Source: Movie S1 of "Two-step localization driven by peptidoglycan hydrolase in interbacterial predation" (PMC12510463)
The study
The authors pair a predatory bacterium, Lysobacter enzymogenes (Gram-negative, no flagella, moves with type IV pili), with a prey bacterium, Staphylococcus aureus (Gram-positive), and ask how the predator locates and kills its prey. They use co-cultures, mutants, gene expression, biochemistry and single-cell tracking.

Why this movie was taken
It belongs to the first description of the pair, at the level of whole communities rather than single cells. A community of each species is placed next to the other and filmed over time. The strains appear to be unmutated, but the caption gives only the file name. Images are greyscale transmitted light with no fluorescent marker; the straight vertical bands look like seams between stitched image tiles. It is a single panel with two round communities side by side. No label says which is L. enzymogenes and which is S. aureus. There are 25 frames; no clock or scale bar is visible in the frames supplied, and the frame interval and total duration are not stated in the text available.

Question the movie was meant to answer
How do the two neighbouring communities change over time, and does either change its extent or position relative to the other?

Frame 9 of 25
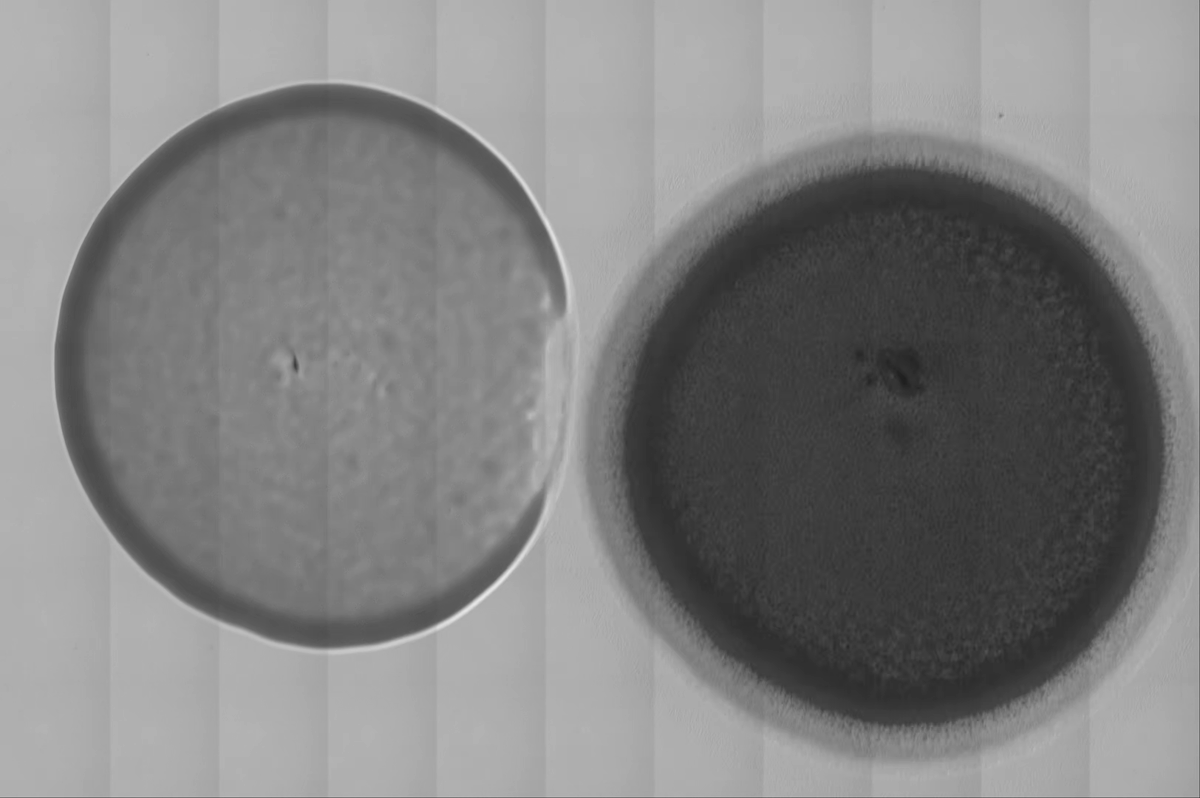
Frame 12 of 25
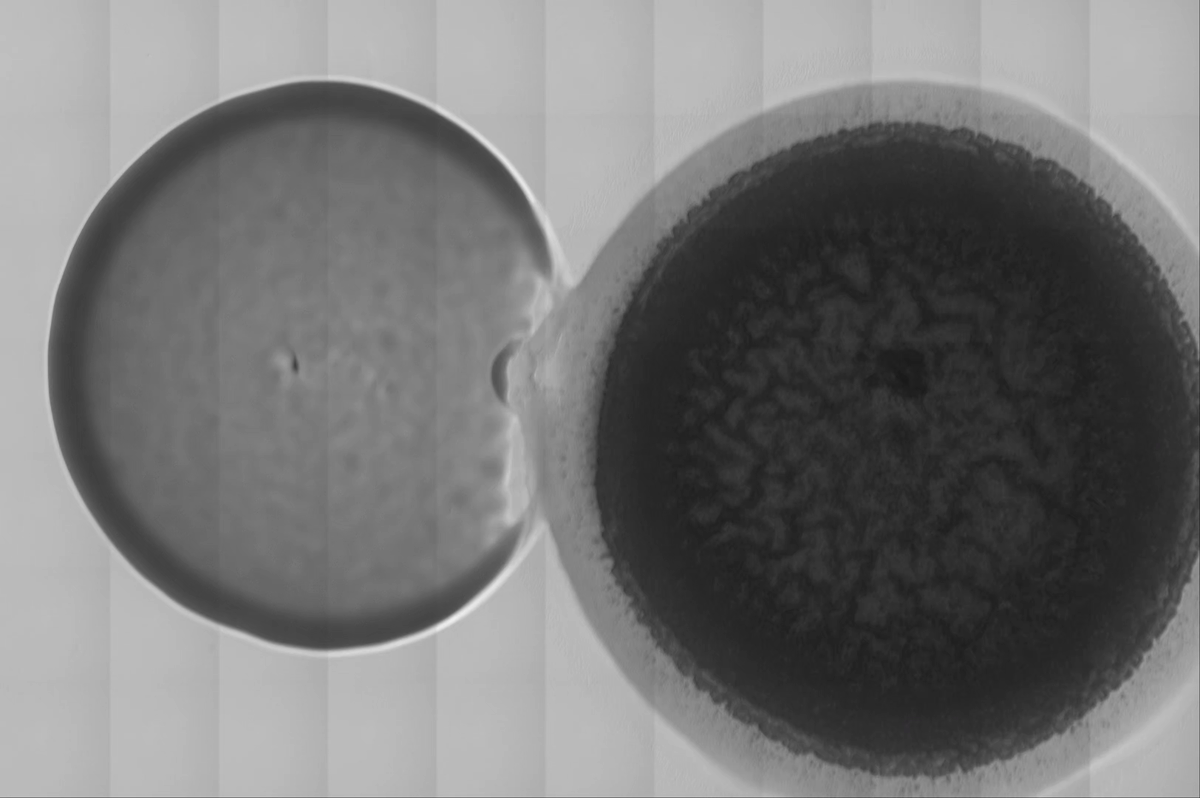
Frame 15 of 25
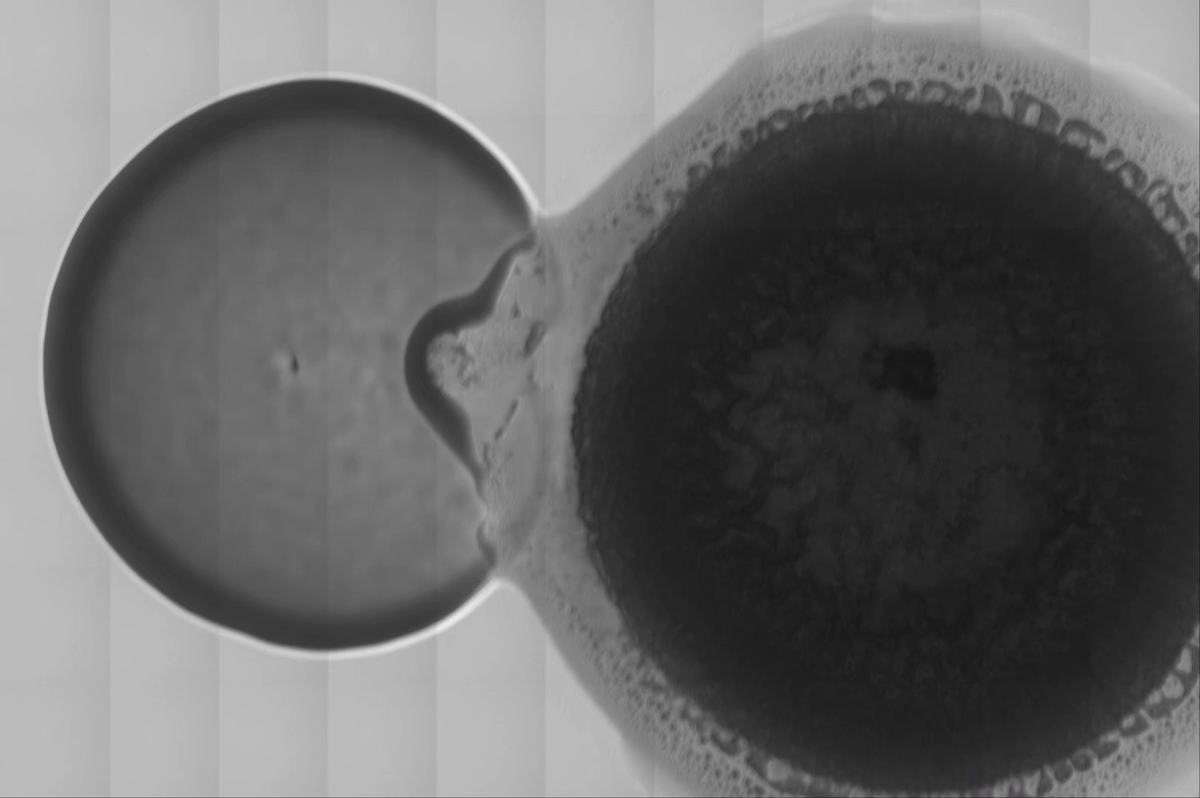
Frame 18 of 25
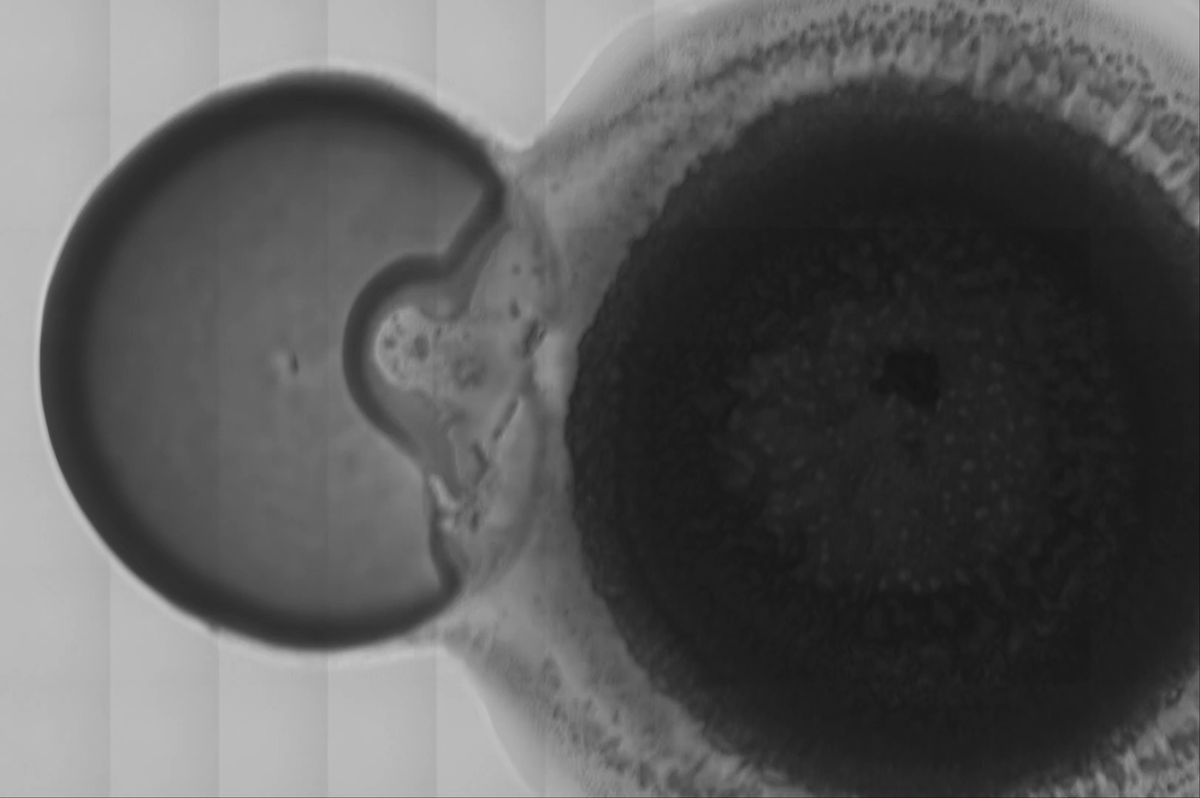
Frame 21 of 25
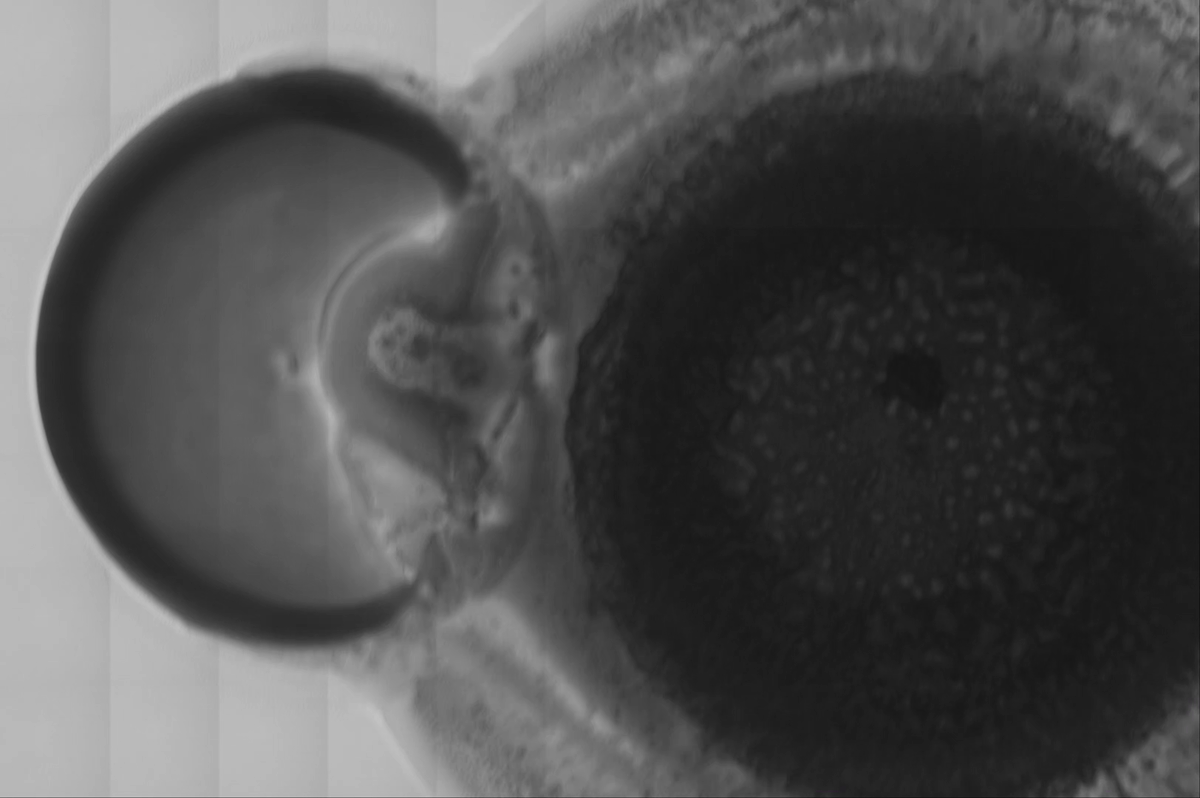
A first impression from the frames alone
The predator rim opens along a concentric line into a chain of loops, absent toward the prey. Seen: a thin pale line appears just inside the rim at frames 10-11; the rim becomes lobed at frame 12, then a row of closed pale cells opens there at frames 13-14, which enlarge and stretch radially by frames 15-17 with smaller holes outside. The prey-facing margin stays comparatively smooth. Inference: an outer rim may be pulled outward while tethered to a slower body, with regularly spaced gaps set by cohesion, a film instability or pilus tension. Why the prey side differs is unexplained: nutrients, fluid supply or confinement could change it.

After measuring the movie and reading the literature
Predator colony's rim opens into loops, less preyward
In one movie, the dark outer rim of a spreading predator colony opens along a circular line into a chain of pale holes joined by thin bridges, and the holes stay four to six times smaller in total area on the side facing the prey.

The test that would settle prey dependence, the predator alone, is not in the material, and the other two movies hold only single cells. Everything below comes from one colony.

The colony is a dark disc with a thin film spreading ahead of it. At frames 10-11 a pale line appears some ten pixels inside the rim. The rim becomes lobed, then opens into a chain of pale cells at frames 13-14, which stretch outward with dark bridges by frames 15-17. The first reader's sequence is right. Two details are not: spacing is irregular, and features outside are mainly dark spots.

'Absent toward the prey' is too strong. Small holes occur in 4/5, 5/5 and 4/5 preyward bins at frames 13-15, against 11/12, 12/12 and 9/9 far bins. What differs is size: hole area per bin is about 2 to 6 times smaller preyward at each of frames 12-15, and the poorest 60-degree window lies 12-24 degrees from the prey axis. The groove is present in 15/16 free-side bins and 0/6 preyward bins at frame 10, but 16/16 and 4/6 at frame 11. So the preyward rim is late and weak, not wholly different. The band outside the dense body widens from 17.5 to 33 pixels in one free sector and 17 to 26.5 in another, and shrinks from 13 to 3 preyward. That measure uses a fixed grey level; a check relative to film brightness failed to run.

The dense body slows from about 14 to 4 pixels per frame while the rim keeps moving. A rim leaving a slower body is therefore plausible. Tension, cohesion and pili are untested, and passive film rupture fits nearly as well; a related Lysobacter makes a biosurfactant ring. Speed mismatch alone does not explain the weak preyward holes.

Films touch at about frame 10-11. Weaker wrinkling preyward at frame 9 hints at an effect before contact, but it is a delay that reverses by frame 12. Nutrients, contact and uneven agar all remain possible.

The paper uses the movie for directional movement. Figs 1, 2, 5 and 7 show no loops; Figs S1 and S20B could not be seen. The nearest opened paper reports smooth Myxococcus edges on prey and flares on agar. The concentric opening into bridged holes is what I did not find elsewhere.

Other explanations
1) Passive liquid-film rupture or dewetting at the colony foot, about 35% and overlapping with the main account. For: rounded holes and spots in the film; biosurfactant ring reported for L. capsici. Against: nothing decisive.
2) For the asymmetry, contact and merging of films at about frame 10-11, about 30%. For: the preyward band shrinks after contact. Against: at frame 9 interior wrinkle texture is already lower at 150-240 deg (21-25) than elsewhere off-prey (37-43, x1000), with a narrow pale gap left.
3) Depleted nutrients or diffusing products preyward, about 35%. For: frame-9 asymmetry, earlier slowing. Against: the wrinkle difference is a delay, reversed by frame 12 (86-91 preyward vs 58-68 opposite).
4) Uneven agar or inoculum aligned with prey by chance, about 25%. For: n = 1; least hole area is centred at 162-174 deg, 12-24 deg off the prey axis. Against: uniform early texture.
5) Focus, seams or compression, under 3%: evolving curved structures, straight seams.

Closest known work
Nearest opened: PMC8570273. Myxococcus xanthus swarms have flares on 1-1.5% agar and a mostly smooth edge on prey. Same: edge patterning differs with prey. Differs: separate plates, flares, no rim opening into holes. Left as new: a rim opening along a concentric line into bridged holes, with smaller holes toward a neighbouring prey colony, in one movie.
PMC5253354 (opened): P. aeruginosa twitching makes rafts leaving a lattice of trails. Same: open mesh behind an advancing front. Differs: under agar, furrow-guided, no ring splitting or prey.
PMC11868832 (opened): pilU loss gives a thick multilayered edge. Same: pili affect edge thickness. Differs: no loops or prey.
PMC4960238 (opened): L. capsici dendrites and biosurfactant ring; L. enzymogenes edge-cell movement noted. Differs: no rim opening.
PMC6453567 (search abstract only): biofilm wrinkling and delamination. PMC6510987 (search abstract only): polymer-film dewetting, physical analogue.

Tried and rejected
Ray-wise gap test failed its positive control: at frame 14 it found the plainly visible far loops in only 3/13 bins, while scoring 5/5 preyward, so its contrary result is reported but not used; its band-width part, relative to film brightness, crashed, so band width has not been checked with that threshold. First run crashed after giving the prey direction. First groove table and hole count mixed rim, spots and prey debris. Automatic crest and film-front tracks jumped between features. Regular spacing was not confirmed. Focus tilt was not found early. Ten searches found no matching loop pattern; coverage is open-access titles and abstracts only. No microns or hours are given because neither is stated.

